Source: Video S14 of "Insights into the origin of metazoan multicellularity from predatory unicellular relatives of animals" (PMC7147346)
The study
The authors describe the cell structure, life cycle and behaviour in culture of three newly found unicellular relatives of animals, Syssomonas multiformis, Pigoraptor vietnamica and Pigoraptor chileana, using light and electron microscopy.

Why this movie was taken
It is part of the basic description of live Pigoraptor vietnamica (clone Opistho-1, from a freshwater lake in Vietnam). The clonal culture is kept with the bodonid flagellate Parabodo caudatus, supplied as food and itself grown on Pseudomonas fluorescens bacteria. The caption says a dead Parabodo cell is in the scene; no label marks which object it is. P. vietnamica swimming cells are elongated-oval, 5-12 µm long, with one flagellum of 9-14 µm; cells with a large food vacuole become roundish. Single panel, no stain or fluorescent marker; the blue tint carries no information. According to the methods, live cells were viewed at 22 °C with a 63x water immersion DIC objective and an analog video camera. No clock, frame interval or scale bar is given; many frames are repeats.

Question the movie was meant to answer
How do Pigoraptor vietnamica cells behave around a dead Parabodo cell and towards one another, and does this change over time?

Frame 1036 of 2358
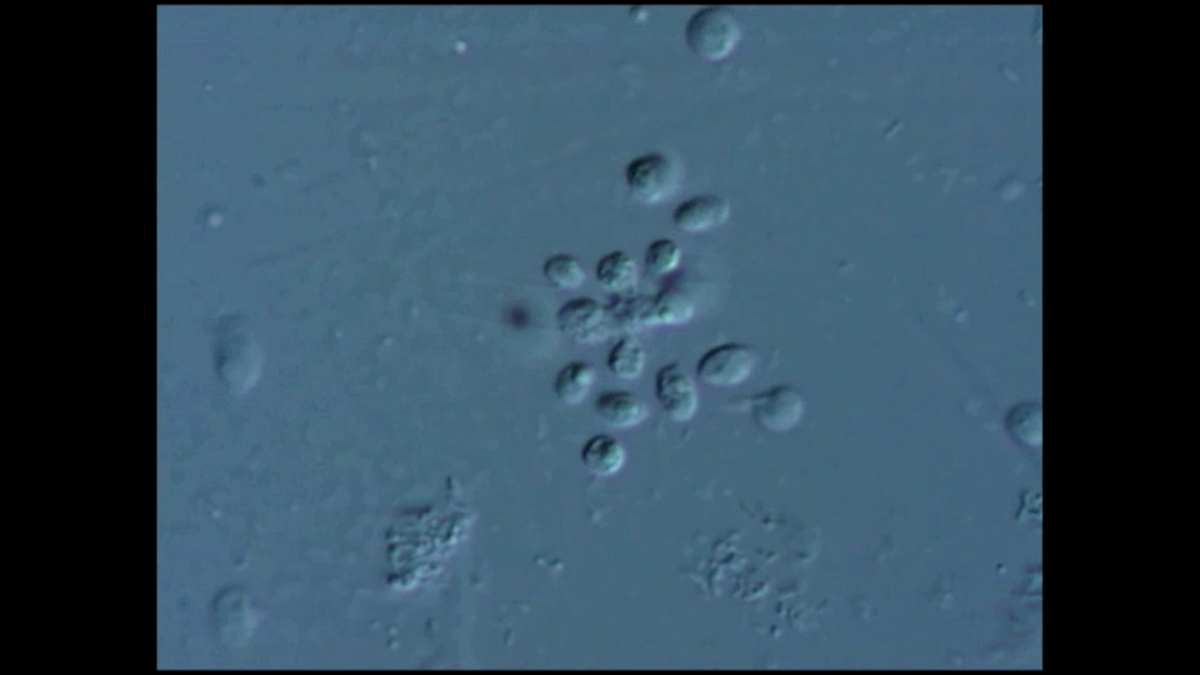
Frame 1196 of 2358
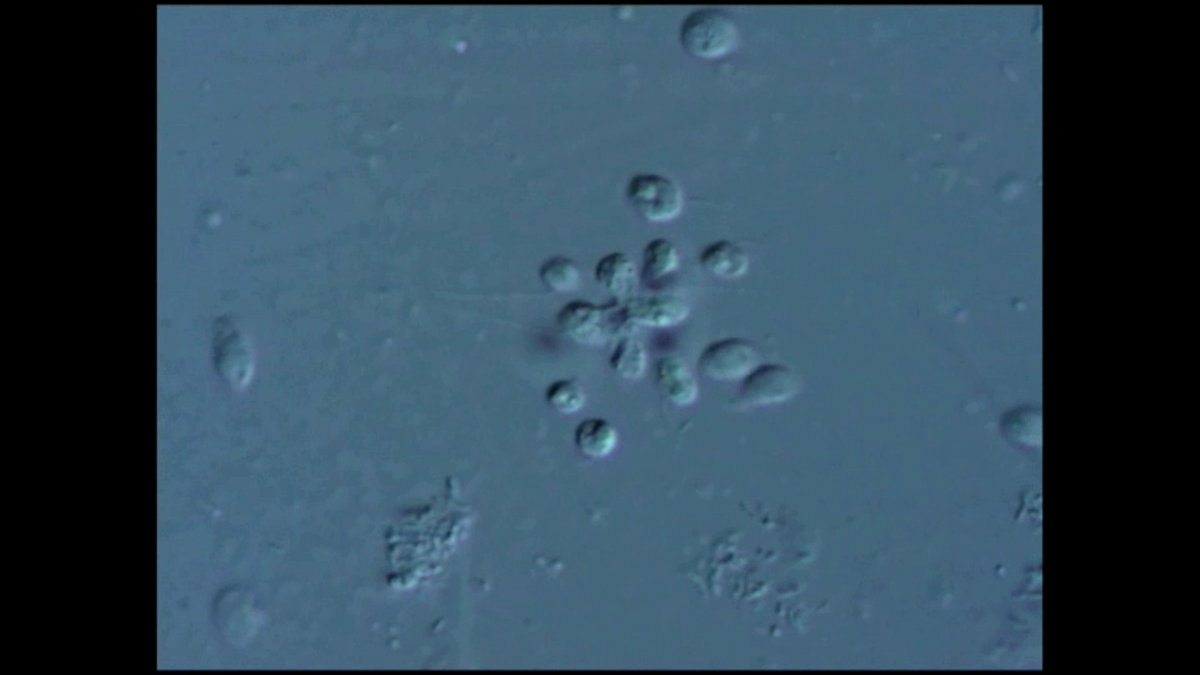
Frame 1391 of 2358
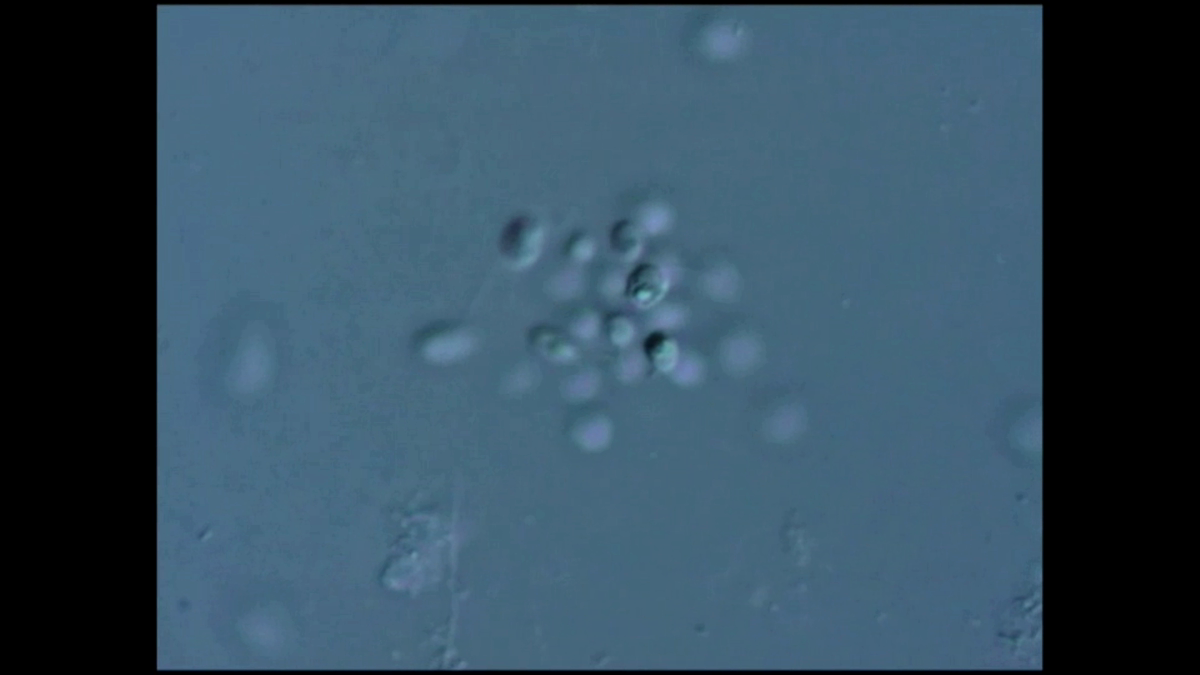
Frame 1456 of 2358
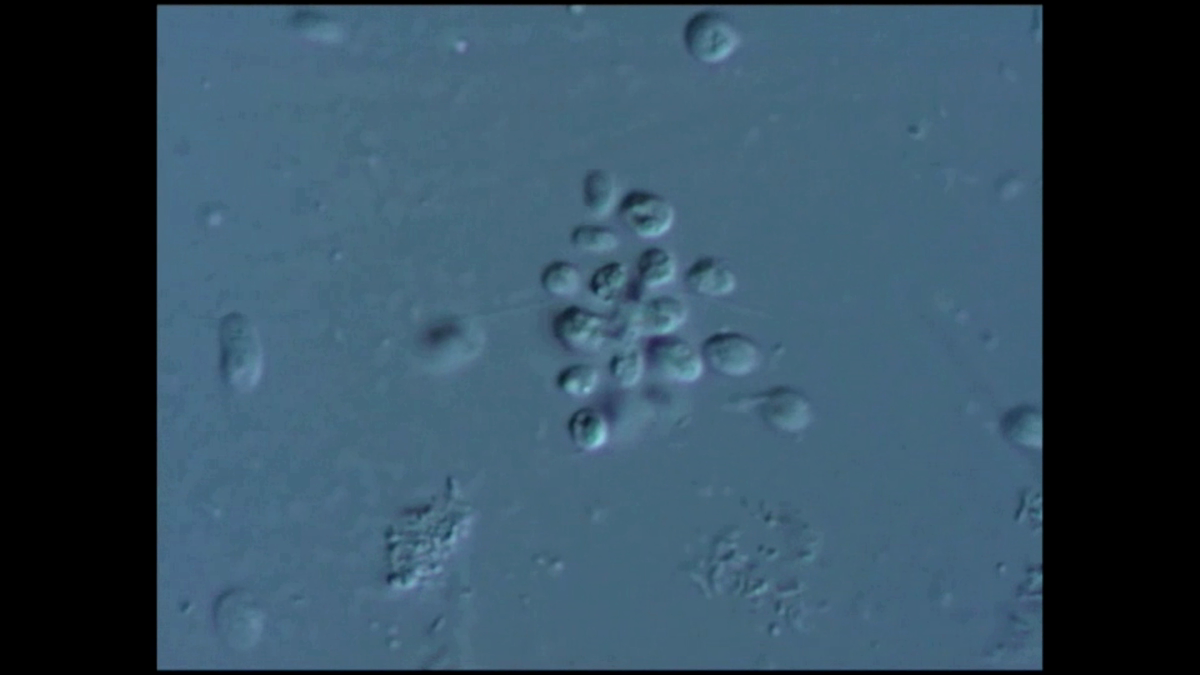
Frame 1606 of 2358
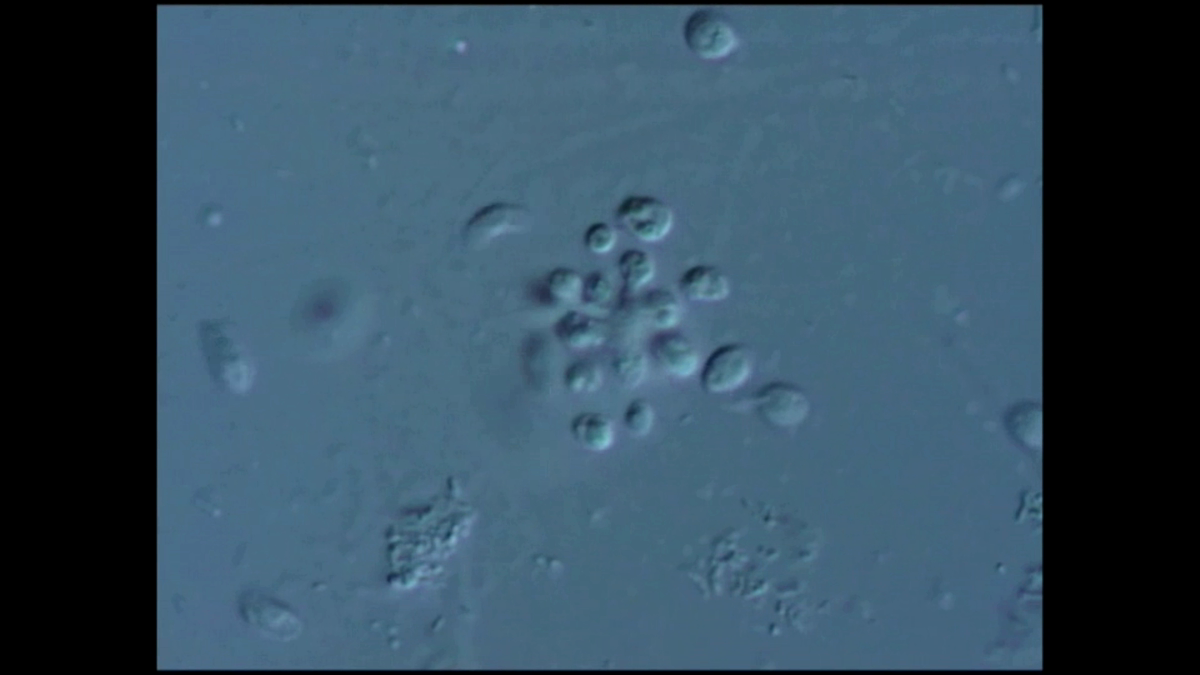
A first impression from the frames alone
The whole ring creeps slowly inward from several sides, as if the aggregate were compacting. Followed across the contact sheets, at least five separate ring cells shift toward the same centre between about frames 1144 and 1750. By eye against the scale bar, each moves roughly 3-8 µm. The large granular cell continues from about frame 1010 to 1846, roughly 14 µm in total if it is one cell, then stops. Meanwhile swimmers cross comparable distances within tens of frames. The neighbouring pair and the debris on the glass do not shift inward, so stage drift or a change of magnification is unlikely. Convergent creep is not explained by random searching around leaking solutes. Possible causes are cells closing in on a shrinking carcass, traction by filopodia or attached flagella, or adhesion that pulls the group together. Filastereans such as Capsaspora are known to aggregate, but nothing here identifies the force. The earlier notes treated the ring as loose and non-adhesive, and this weakens that reading.

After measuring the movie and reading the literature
Early-settled predators creep inward toward dead prey
In one film, all six clearly tracked single-celled predators that had settled early, a short distance from a dead prey cell, crept 4-8 micrometres toward it from different sides, while three cells already touching it and two later arrivals did not.

Around a dead Parabodo, Pigoraptor cells swim in and settle. The first reader thought the whole settled ring then creeps inward. That is too broad. The three followed cells already on the carcass did not creep in, and two cells that landed later moved slightly outward. What holds is narrower: 6 of 6 clearly tracked cells that had settled by about frame 1150 without touching the carcass moved 3.7-7.8 µm toward it by 1793, from several sides. Counting one cell of uncertain identity and the two late arrivals, it is 7 of 9 inward and 2 outward.

For the six, the direction holds for all 64 trial centres and is unlikely for random headings (p = 6e-5, those six only); 13 of 15 distances between them shrank and two grew slightly. Inward steps far outnumber outward ones. Static debris rules out stage drift and zoom. A neighbour at similar radius stayed, but its species is unknown and it may be stuck, so it is a weak control.

The movement is temporary. Automatic tracks are one-sided inward in 1149-1301 and 1445-1789 but not in three later segments. A cross-fade at about 1797-1833 hides unknown time, so the large cell's claimed 14 µm to frame 1846 is not confirmed; 10.5 µm is. When the creep begins could not be tested.

The cause is untested. A shrinking carcass should first bring in the cells attached to it; it does not. One contracting network should move distant cells furthest and together; distance moved is unrelated to starting radius and steps are not synchronous, though six cells and few steps make this weak. The largest cell moves at right angles to a nearly still flagellum, but this could be seen in one cell only. I infer separate approach by gliding or filopodia. The species has substrate-attaching filopodia, yet none was resolved on a creeping cell. Tethers, weak thrust, crowding and flow remain open.

It did not repeat: in the P. chileana feeding movie one of three settled outer cells crept in, one reversed and one drifted out. There is no second P. vietnamica feeding movie.

The paper reports attraction, joint feeding and loose aggregates; Fig. S1D marks swimming approach in Syssomonas. I did not find the slow phase there. Capsaspora cells are known to be pulled together by retracting filopodia. This is a real, measured detail of one event and a plausible new case of a known kind, no more.

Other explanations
1. Separate cell-to-cell filopodial tethers, about 20%. For: known in Capsaspora; early cells only, as if tethered. Against: visible lines point outward and none links a creeping cell to the centre.
2. Weak flagellar thrust or crowding into free space, about 20%. For: flagellates; C takes a vacated place. Against: T's flagellum, seen in 1 of 6 cells only.
3. Closing on a shrinking carcass, about 6%. For: granular patch largely gone by about 1457 by eye (area not measured). Against: contact cells do not move in; outer cells continue later.
4. Inward water flow, about 6%. Against: L stalls alone and N1, N2 go out; neighbour I stays, but its species is unknown and it may be glued to the glass. Flow was not measured.
5. Drift, zoom, focus or cell replacement, about 3%. Against: static debris; lowest match 0.83 or more for T, C, H, L. D and K have low matches (0.18, 0.33) before 1153 or while turning, so rest on overlay.

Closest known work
PMC7147346 (opened, passages; Figs 1, 6, S1): same cells and same movie, attraction to shared prey; lacks the slow phase of settled cells. Nearest mechanism: PMC13171883 (opened, passages): Capsaspora filopodia in contact retract and pull cells together; differs in lipid trigger, amoeboid cells, visible tethers, no prey. PMC13366479 (opened, passages): Ministeria aggregates with linking filopodia and possible feeding benefit; no carcass. PMC10959527 (opened, passages): contractile Capsaspora mutants pack more densely. PMC3870316: abstract only. What is left as new: the measured inward creep of 6 early-settled cells in one movie, with contact cells staying.

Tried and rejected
Drift and zoom; cell replacement; centre bias; uniform contraction, weak test with n = 6; search for inward tethers by averaging and filtering, negative, but it does find flagella and threads. Claim of 'whole ring' rejected by the wider census. Not run or not possible: true speed (no clock), carcass area, water flow, onset. A S15 debris track failed; the fixed rod there stayed within about 3 px.

